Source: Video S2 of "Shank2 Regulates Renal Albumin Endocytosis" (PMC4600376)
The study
The authors ask whether Shank2, a large scaffolding protein first found at neuronal synapses, has a role in how kidney cells handle albumin. They use cultured podocytes and live imaging of the kidney in wild-type and Shank2 knockout mice.

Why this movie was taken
It is the knockout half of a wild-type/knockout comparison (Video S1 is the wild type). The exteriorised left kidney of an anaesthetised Shank2 knockout mouse (10 to 16 weeks old) is filmed by intravital multiphoton microscopy with a 40x water objective. Hoechst (blue, nuclei) and FITC-labelled bovine serum albumin (green) are injected through a jugular catheter. Renal tubules also have their own autofluorescence. Single panel, 512 by 512 pixels, 84 frames; images were acquired every 2 s. No clock or scale bar is visible in the first and last frames, the injection times are not stated, and it is not stated whether the file contains every acquired image.

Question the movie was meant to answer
After injection into a Shank2 knockout mouse, where and when do the nuclear dye and the labelled albumin appear in the kidney, if at all?

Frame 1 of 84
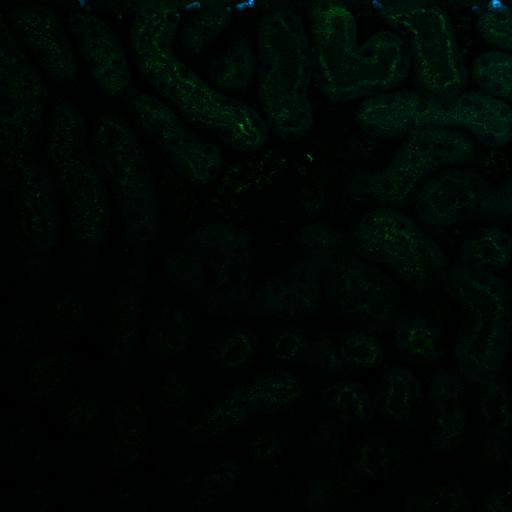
The living kidney cortex is packed with tubules, mostly proximal by their thick epithelium and granular interior, separated by dark spaces where the peritubular capillaries run. Blood normally passes first through glomeruli, where endothelium, basement membrane and podocyte slit diaphragms hold back nearly all albumin. Proximal cells retrieve what leaks through by megalin- and cubilin-mediated endocytosis at the brush border and send it to lysosomes. The experiment asks whether losing Shank2, a scaffold that could organise membrane proteins in podocytes or tubule cells, changes this handling. FITC-albumin should first mark plasma, then reveal any filtration and uptake; Hoechst, a small DNA dye, should leave the blood and stain nuclei.

At present the tubules look to be at baseline. The capillary spaces stay dark even after brightening, and no tubule shows a row of stained nuclei, so neither dye has detectably arrived through the blood. A few compact bodies at the very edge of the field are intensely bright in the Hoechst channel; they could be surface or capsular cells already touched by dye, or capsular collagen, and do not show delivery to the cortex. The faint tubular glow is most likely autofluorescence: diffuse cytoplasmic NAD(P)H and flavins, plus granules, probably lysosomal, which in several tubules line the lumen. Because this overlaps the FITC signal, such granules cannot be counted as albumin uptake. A larger rounded profile near the centre might be a glomerulus, but without filled capillary loops I cannot tell it from a tubule bend.

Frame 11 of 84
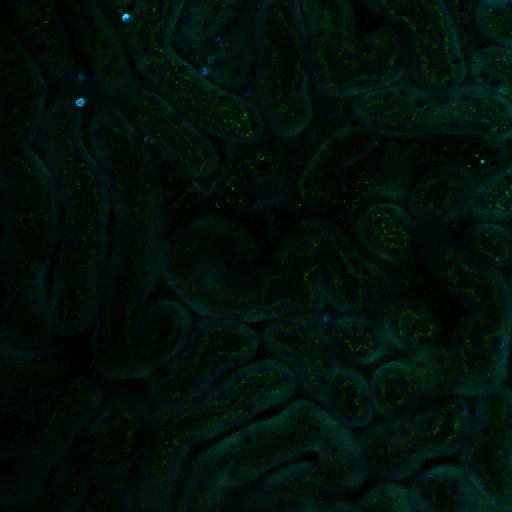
Blood has now carried a dye into the cortex, most likely Hoechst ahead of the albumin. The peritubular spaces were still dark at frame 6. By frame 8 a diffuse signal outlines the tubules, and by frame 11 it extends into the outer, basal part of many walls, fading toward the lumen. Hoechst is small and membrane-permeant, so it probably leaves the capillaries and enters tubule cells across their basolateral side. A few compact, intensely bright bodies between tubules stay in place from frame 9, probably nuclei of endothelial or interstitial cells, which meet the dye first. Most tubule nuclei are still dark.

FITC-albumin should fill the vessel lumens, yet narrow slits between the glowing walls remain dark, so I see no clear sign of it. Lumens have not filled, and the apical granules were there beforehand. One lower tubule already had a diffuse cytoplasmic haze at frames 3 to 7, about twice as bright in the FITC channel as its neighbours and with little Hoechst-channel signal. Since this came before any detectable dye, it is autofluorescence, perhaps of an injured or unusual segment.

The focal plane shifted after frame 1, showing the suspected glomerulus to be a coiled tubule.

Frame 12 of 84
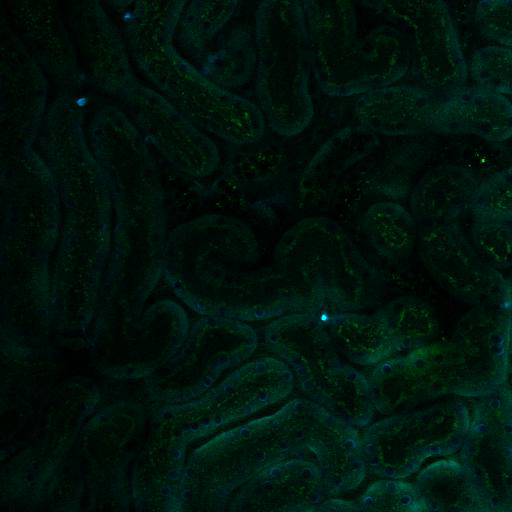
Hoechst now appears to be reaching the DNA of the tubule cells themselves. In the lower tubules, especially the proximal-looking ones, many nuclei carry a thin stained rim or crescent around a still-dark interior, where at frame 11 only a few hinted at this. That fits dye entering from the cytoplasm and binding first to chromatin beneath the nuclear envelope, where dense heterochromatin usually lies, before the interior fills. The basal cytoplasm still glows, so the supply route I proposed from the capillary side holds. Interstitial or endothelial nuclei remain far brighter, as expected for cells nearest the blood.

The focal plane also moved: two rounded tubule sections now read as one elongated tubule. Some newly visible rims, and the sudden brightness of one interstitial nucleus, may therefore be cells coming into focus rather than rapid uptake.

FITC-albumin is still not evident. Vessel slits and tubule lumens stay dark, and the hazy tubule wall is the one that stood out before any dye arrived, so its return with the shifted plane is autofluorescence coming back into focus.

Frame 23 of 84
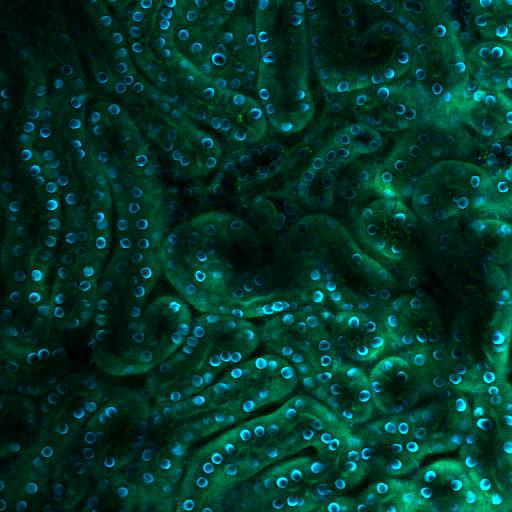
Hoechst has now crossed into tubule cells throughout the cortex and is loading their DNA. Tubule nuclei at a nearly constant depth brighten between frames 14 and 16 and again from 19 to 23, by about half each time in the lower tubules, so this is real uptake, which I could not claim at frame 12. A jolt around frame 17 changed the plane and brought many other nuclei into view. Most nuclei are still crescents or rings, brighter on one side, so chromatin binding is probably still limited by dye supply. Elongated, intensely stained nuclei between tubules at frames 14 to 16 were probably endothelial or interstitial, again ahead of the epithelium.

The rising cytoplasmic glow need not be albumin: weakly bound Hoechst emits at longer wavelengths, overlapping FITC. Several capillary slits remain dark, arguing against plasma filled with FITC-albumin. The hazy tubule brightened in steps at frames 13 and 16, each with a change of plane, then left view with the jolt. It glowed before any dye came, so autofluorescence at a different depth is the likelier reading; some albumin uptake is not excluded but has no vascular phase to supply it.

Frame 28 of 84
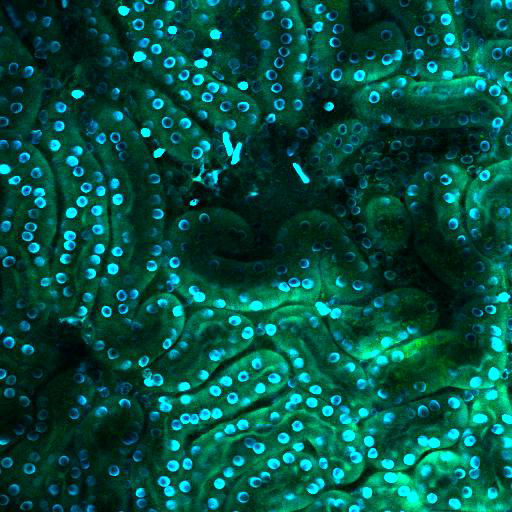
Tubule cells keep drawing Hoechst from the blood, and its binding is spreading through their nuclei. Many crescents in the lower tubules have become nearly full discs with a small dark core, fitting dye reaching interior chromatin after the rim. The focal plane shifts until about frame 26, but the same nuclei fill a little more from then to frame 28, so loading is real.

Uptake is uneven: nuclei of a narrow tubule with crowded cells, perhaps distal, and of the dim central coil remain thin rings. Local blood supply, membrane transporters or depth could each explain this.

Rod-shaped and compact nuclei, now intensely stained in and around the dark central gap, probably belong to endothelial, interstitial or capsular cells; refocusing revealed at least some of them.

Since frame 24 thin continuous lines have come into view along the inner faces of the lower tubules, marking brush borders around nearly closed lumens. They appear as the plane shifts, and their FITC-to-Hoechst signal ratio matches the cytoplasm beside them, so they look like apical Hoechst rather than FITC-albumin, which also still lacks a vascular phase. The hazy tubule, back with the plane, is the one that glowed before any dye.

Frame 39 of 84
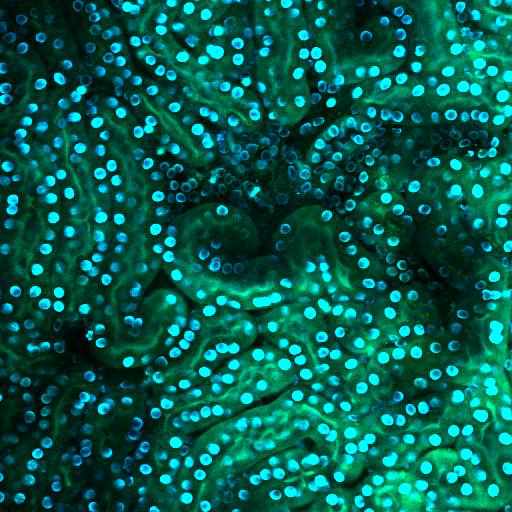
The tubule cells have gone on accumulating Hoechst, and many nuclei have filled from crescents to solid discs. The rod-shaped landmarks stay in place to frame 35, so this filling is real. Even the crowded, narrow tubule that lagged earlier brightens, by about a fifth between frames 29 and 35, so it was delayed rather than excluded. From about frame 37 the plane shifts: the rods vanish and small, ring-stained nuclei, perhaps distal tubule, appear in the gap.

The brush-border lines persist but do not build up. At near-constant depth, from frame 26 to 33, they stay about 1.8 to 1.9 times as bright as the cytoplasm beside them, rising only in step with it; later they fade in some tubules and appear in others as the plane moves. Their FITC-to-Hoechst signal ratio stays that of the surrounding cytoplasm, so trapped FITC-albumin is unlikely to be the main source. Hoechst filtered or exported into the narrow lumen is likelier; human ABCG2 (Bcrp) transports it (PMC2394461), though nothing here tests export. Several capillary slits remain dark.

The hazy tubule dims between frames 28 and 35 while Hoechst keeps rising, then leaves with the refocus, so it shows no progressive albumin uptake.

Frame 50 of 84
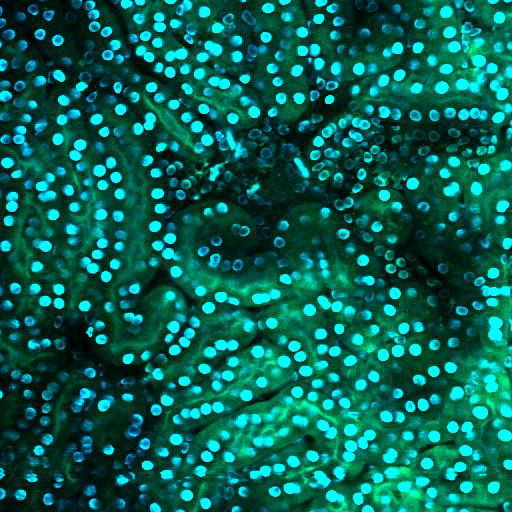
The tubule cells are still taking up Hoechst, and in well-stained tubules the nuclei are nearing the end of their visible filling. The depth slips briefly, as at frame 42, but the plane is nearly the same at frames 41 and 50, and between them a row of nuclei along one lower tubule goes from dark-cored to solid, so dye is still reaching interior chromatin. Many nuclei now saturate the display, so a solid disc no longer proves that binding is complete. The crowded, probably distal cells also gain stain but mostly keep rings, as do nuclei in the dim coil and lower left, consistent with slower loading or greater depth.

The rod-shaped nuclei in the gap returned by frame 41 in their old places, confirming that stationary cells had merely left focus.

The brush-border signal does not build steadily: some lines persist, while others fade or blur as the plane shifts, and all keep the FITC-to-Hoechst signal ratio of nearby cytoplasm. With capillary slits still dark, this weakens the case for progressive trapping of filtered FITC-albumin, though a small amount could hide within the autofluorescence and Hoechst overlap.

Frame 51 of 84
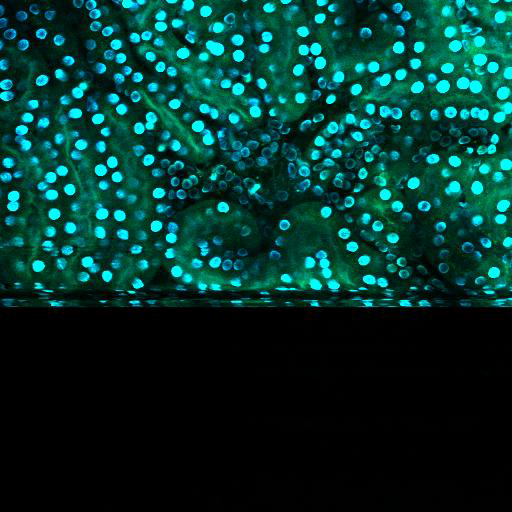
The tissue shows no new physiological response here. The recording was interrupted partway through this scan: nuclei are squashed into streaks just before the image cuts to black, so the tissue or stage moved and then signal collection stopped. The blank lower part therefore says nothing about dye loss, perfusion or cell death there, and the next frame may not follow 2 s later.

In the part that was scanned, the focal plane has shifted again. The rod-shaped nuclei in the central gap are mostly gone, and the crowded small nuclei glimpsed around frame 37 are back. Most are still thin rings while neighbouring proximal nuclei are solid, which supports slower Hoechst loading in these probably distal cells, though depth could contribute. Several brush-border lines look sharper, most likely because of the refocus. The capillary slits stay dark, so up to this break I see no convincing plasma phase of FITC-albumin.

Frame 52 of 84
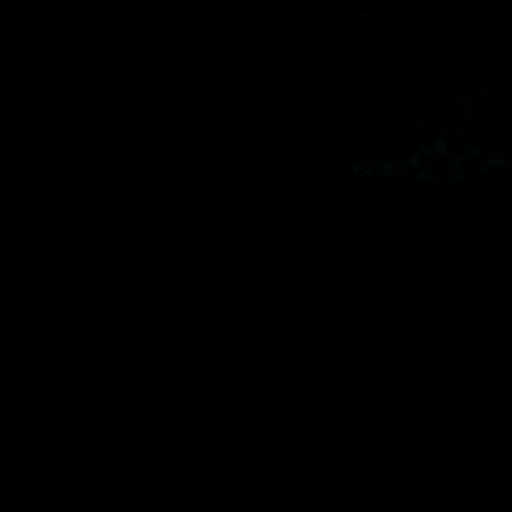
The kidney's state cannot be read here, because almost no signal was collected from any of the tissue. The tubule cells have not lost their dye: Hoechst bound to DNA would not leave every nucleus between two scans, and the intrinsic NAD(P)H and flavin glow, which needs no injected dye, has vanished along with it. Losing both together points to interrupted excitation or detection, or to the tissue leaving focus, rather than to washout, failed perfusion or cell death.

The few specks on one side appear only after strong amplification and cannot be matched to particular cells, so they are not evidence of FITC-albumin arriving.

The break may have been made for refocusing, a settings change or another injection, but nothing shown distinguishes these. When the tissue returns, dark capillary slits turning bright would be the clearest sign of labelled plasma. A change in overall tubule brightness alone could simply reflect altered settings or depth.

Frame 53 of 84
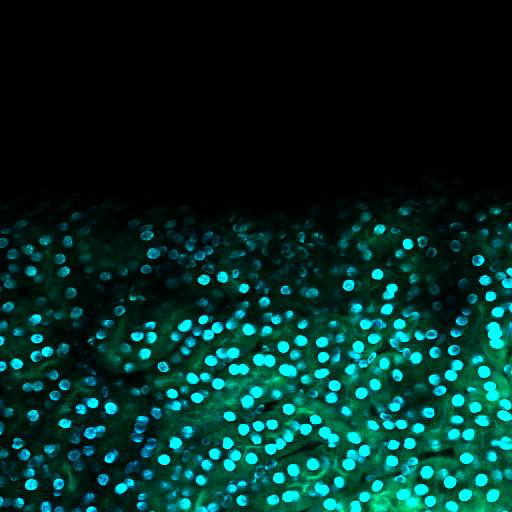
The tubule cells have kept their Hoechst through the break, confirming that the blank frame was lost signal rather than dye washout or cell death. Once tissue reappears partway through the scan, many tubule nuclei are solid, saturated discs, while others still show rims, crescents or textured chromatin. That mix fits the uneven loading seen before, but the plane may differ and the gap may exceed 2 s, so I cannot count any nucleus as newly filled. The dark upper third fades gradually into tissue, probably because focus or signal was recovering during the scan, so it says nothing about perfusion there.

The FITC-channel glow is stronger in the deeply stained lower tubules, with short curved lines that probably mark brush borders, but it is no stronger relative to Hoechst than before the break. Several narrow slits between tubules, probably capillaries, remain dark. If they are, plasma still carries no detectable FITC-albumin, and the glow is better explained by Hoechst overlap with some autofluorescence.

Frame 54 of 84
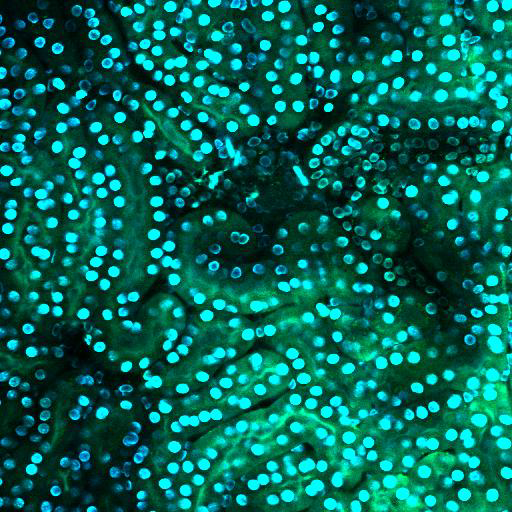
The same cortex is back in a complete scan, its tubule cells still holding Hoechst. The rod-shaped nuclei have returned to the central gap, so the dark upper third at frame 53 was a recording gap, not lost perfusion.

The crowded, probably distal cells still have sharp, ring-stained nuclei, although the proximal rows on either side are mostly solid discs. Since both are in focus side by side, depth alone cannot explain the lag; slower dye entry, stronger export or a different chromatin arrangement probably contributes. The dim coil also keeps rings.

Brush borders trace long, continuous lines through the lower tubules, but the slits beside them, probably capillaries, remain dark, so I still see no plasma phase of FITC-albumin. Well-stained nuclei also saturate the FITC channel, where albumin would not be expected, so Hoechst clearly spills into it. That makes Hoechst overlap and autofluorescence the safer readings of the tubule glow, without excluding a little albumin.

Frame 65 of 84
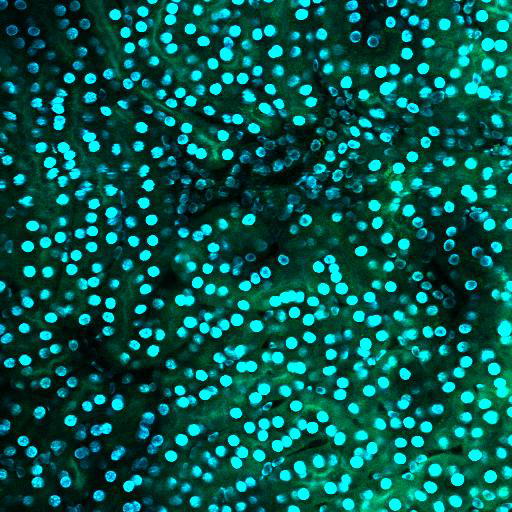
The tubule cells retain their Hoechst, but most of the change here comes from the kidney moving through the focal plane, not from a new response. Rod-shaped nuclei have left the central gap by frame 57 and crowded small nuclei replace them; the depth partly reverts at frames 62 to 63, though without the rods, then shifts again. Horizontally smeared nuclei in several scans fit brief tissue motion, perhaps breathing.

Loading does continue in the lower left. The same nuclei, compared at matching depth, brighten between frames 57 and 62 and again between 60 and 65, and many now show stained interiors with bright spots. These are probably chromocentres, the AT-rich clusters of mouse heterochromatin that Hoechst favours. The crowded, probably distal nuclei in the gap still look mostly dim or ring-shaped.

The brush-border lines and lower-tubule glow weaken, and partly recover at frames 62 to 63, so they follow depth more than accumulation. Thin, probably capillary slits remain dark, so I still see no convincing plasma phase or progressive uptake of FITC-albumin.

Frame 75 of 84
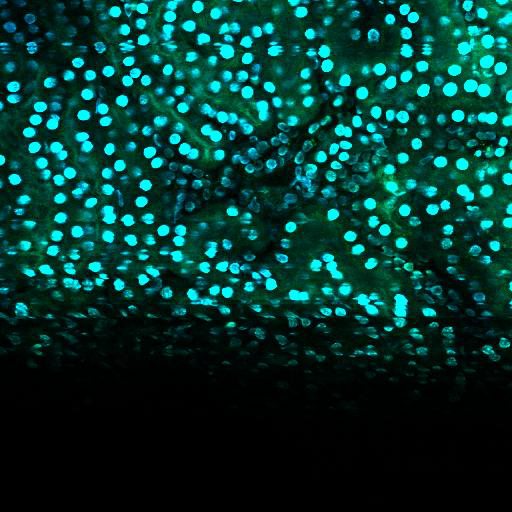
The tubule cells hold their Hoechst until the kidney itself moves out of the imaged plane. Through frame 73, most proximal nuclei stay solid and saturated. Nuclei in the lower left are still slowly loading: compared at the same depth they are brighter at frame 73 than at frame 63. The crowded, probably distal nuclei around the gap look fuller at frames 72 to 73 than at frame 65, but against frame 63, which shares their depth, they have hardly changed; refocusing explains most of it.

In the current scan, nuclei first smear sideways, then look flattened, smaller and textured, before all signal fades. Unlike the abrupt cut at frame 51, this gradual loss probably records tissue sliding out of focus as it was scanned. Some of the dim, flattened nuclei could be superficial or capsular cells crossed on the way, but motion can distort tubule nuclei in the same way. The darkness therefore does not show dye loss, failed perfusion or cell death.

Before this displacement, a probable capillary slit in the lower tubules was still dark while nearby brush-border lines persisted, so FITC-albumin had still shown no clear plasma phase.

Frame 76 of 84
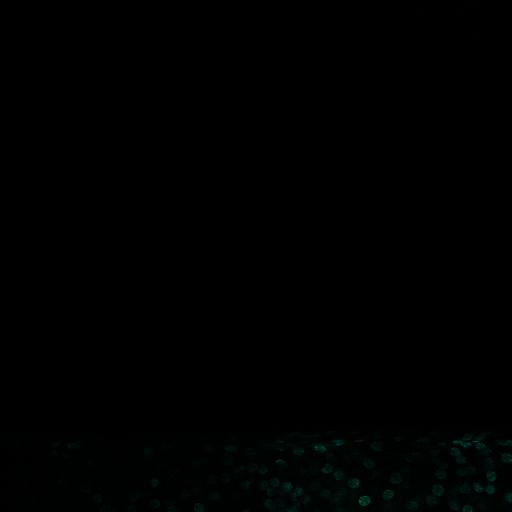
The tubule cells are still holding Hoechst, and the darkness carried over from frame 75 again reflects lost signal, not dye washout or cell death. Late in this scan, rounded nuclei reappear very faintly, the first ones smeared sideways as if the kidney were still moving. Their size and crowding suit tubule epithelium, but I cannot tell whether they are the same cells or name their segment.

The nuclei are far dimmer than the saturated discs before the gap, yet many keep clear outlines. That suggests a deeper plane, where tissue scatters the excitation light, or reduced excitation or detection; a sudden fall in DNA-bound dye is unlikely. The stronger return on one side could mean the tissue is tilted. Frame 75's fading therefore need not have been tissue movement alone.

The faint glow around nuclei, seen only after strong amplification, cannot separate FITC-albumin from Hoechst overlap or autofluorescence, and no vessel lumen can be assessed.

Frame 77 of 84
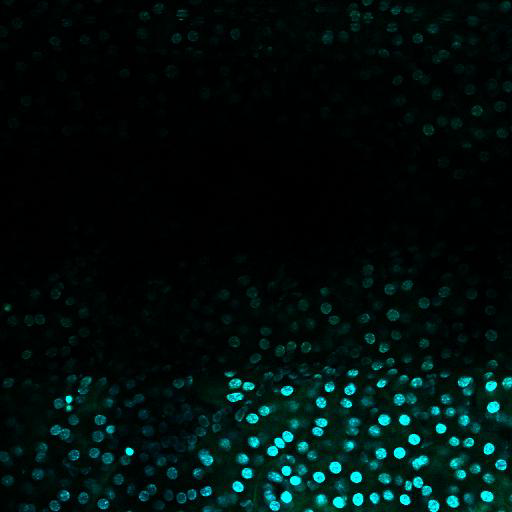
The tubule epithelium is still loaded with Hoechst, and its return over this scan shows again that the dark interval was lost signal. Nuclei are dim at first, nearly vanish, reappear dimly, then brighten sharply across a narrow band where several look flattened. Flattening and brightening together suggest that the kidney or focus jumped during the scan, although a change in excitation or detection could add to the step. It is too abrupt to be new dye uptake.

Where they do not saturate, many nuclei show stained interiors with bright specks, probably chromocentres, so dye has reached interior chromatin in these cells. They may not be the cells seen before frame 75, so I cannot call this further filling. A few small, intensely bright bodies among dimmer nuclei are probably interstitial or endothelial nuclei.

Cytoplasm gives only a faint glow, and brush borders and capillary outlines are not resolved. No FITC-albumin-filled vessel is evident, but plasma cannot be judged reliably here.

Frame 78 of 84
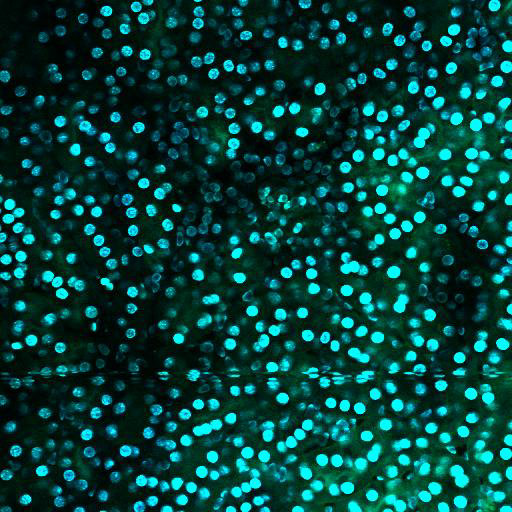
The cortex is back across a whole scan, and its tubule cells are heavily loaded with Hoechst. Nuclei that were faint or invisible one frame ago are now bright, many of them saturated. DNA cannot bind that much dye between two scans, so this is recovered focus or signal. A narrow band of smeared nuclei shows that the kidney still jerked briefly, perhaps with a breath.

Loading remains uneven. Small, crowded nuclei, perhaps distal tubule, keep thin rims or mottled interiors right beside solid, probably proximal nuclei. This again argues for a difference between cell types, although the plane may not match the earlier one. A few thin or folded nuclei between tubules may be endothelial or interstitial.

A hazy FITC-channel glow surrounds the most saturated nuclei on one side, where Hoechst overlap or autofluorescence could explain it. No bright vessel network appears, and brush borders are not clearly resolved, so neither plasma FITC-albumin nor its uptake is demonstrated.

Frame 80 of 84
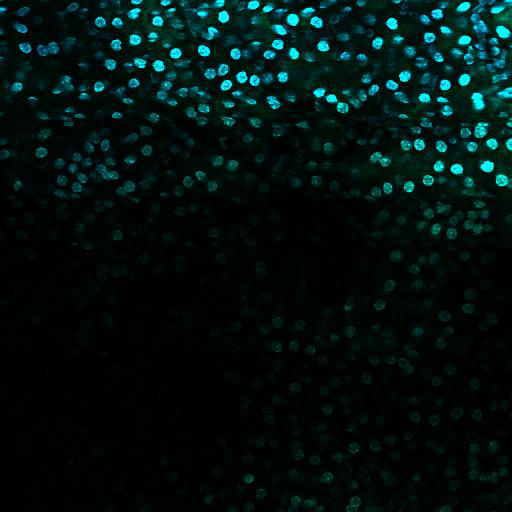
The tubule cells still hold their Hoechst, and the changes follow movement or signal collection more than cell physiology. At frame 79 most proximal nuclei are saturated discs, while the crowded, probably distal nuclei among them keep dim rings, so the loading difference persists. The nuclei then shear into slanted streaks and dim abruptly late in that scan, suggesting a jolt. They fade further in steps during the current scan. The last nuclei are faint but round, with textured chromatin. Their DNA has therefore kept dye, and a deeper plane or weaker excitation or detection explains the dimming better than washout.

The lower tubules' FITC-channel glow strengthens at frame 79, then falls at the same jolt as the nuclear signal. This shared rise and fall favours Hoechst overlap, autofluorescence or depth over newly arriving FITC-albumin, which should also light a vessel network. None appears, and the dark region cannot test for it.

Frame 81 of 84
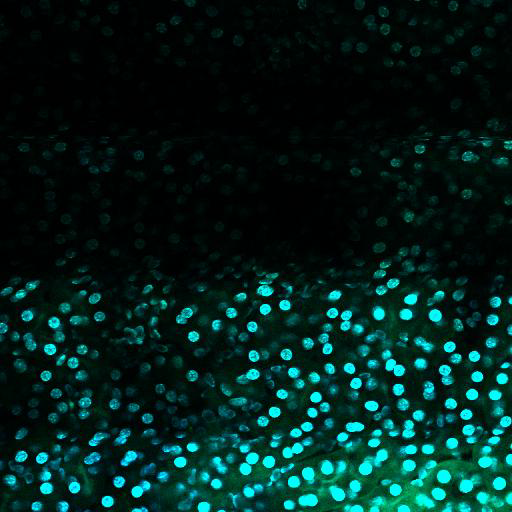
The tubule cells come back into view still loaded with Hoechst, so the fading at frame 80 was again lost signal, not washout. Nuclei in the first half of the scan stay dim but keep round outlines and textured chromatin, with one thin line of smearing that fits a brief jerk. They then brighten over a short band where many look slanted or flattened, and become saturated discs beyond it. Distortion together with recovery suggests the kidney or focus was moving back during the scan, though restored excitation or detection could contribute.

Between the solid, probably proximal nuclei lie thin, folded or curved ones, probably endothelial or interstitial, and some dimmer, mottled nuclei, so uneven staining persists.

The FITC-channel glow is strongest in the lowest tubules, where curved lines probably mark brush borders or tubule edges. It rises alongside the nuclear signal within one scan, and a narrow slit beside it, perhaps a capillary, stays dark. This favours recovered autofluorescence and Hoechst overlap over newly arrived FITC-albumin, without excluding a little uptake.

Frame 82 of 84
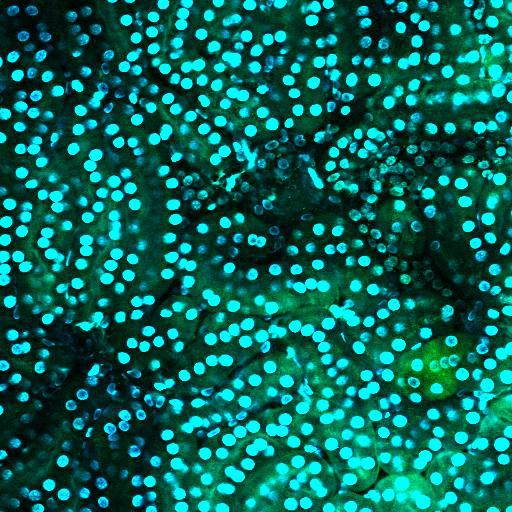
The cortex is back across a complete scan, its tubule cells heavily loaded with Hoechst. The rod-shaped nuclei, probably endothelial or interstitial, lie in the central gap again, so around the gap this is about the same plane as before the disturbances; the lower field is at another depth. Most proximal nuclei are saturated discs. Beside the gap, the same crowded, probably distal nuclei are brighter than at frame 54 but still include many rings and mottled nuclei, and many nuclei of the dim coil have filled, fitting delayed rather than blocked loading. Cells in the lower left also have incompletely filled nuclei.

One rounded tubule section near the lower right glows strongly in the FITC channel through its cytoplasm, although several of its nuclei are only rings. Hoechst overlap therefore explains it poorly. It lies where the hazy tubule glowed before any dye, and has a similar FITC-to-Hoechst signal ratio, about four, so it is very probably the same autofluorescent segment cut at another depth, perhaps injured. It is several times brighter than at the start, so some added albumin cannot be excluded. Since neighbouring tubules lack this signal and the thin, probably capillary slits stay dark, it does not show general filtration or uptake of FITC-albumin.

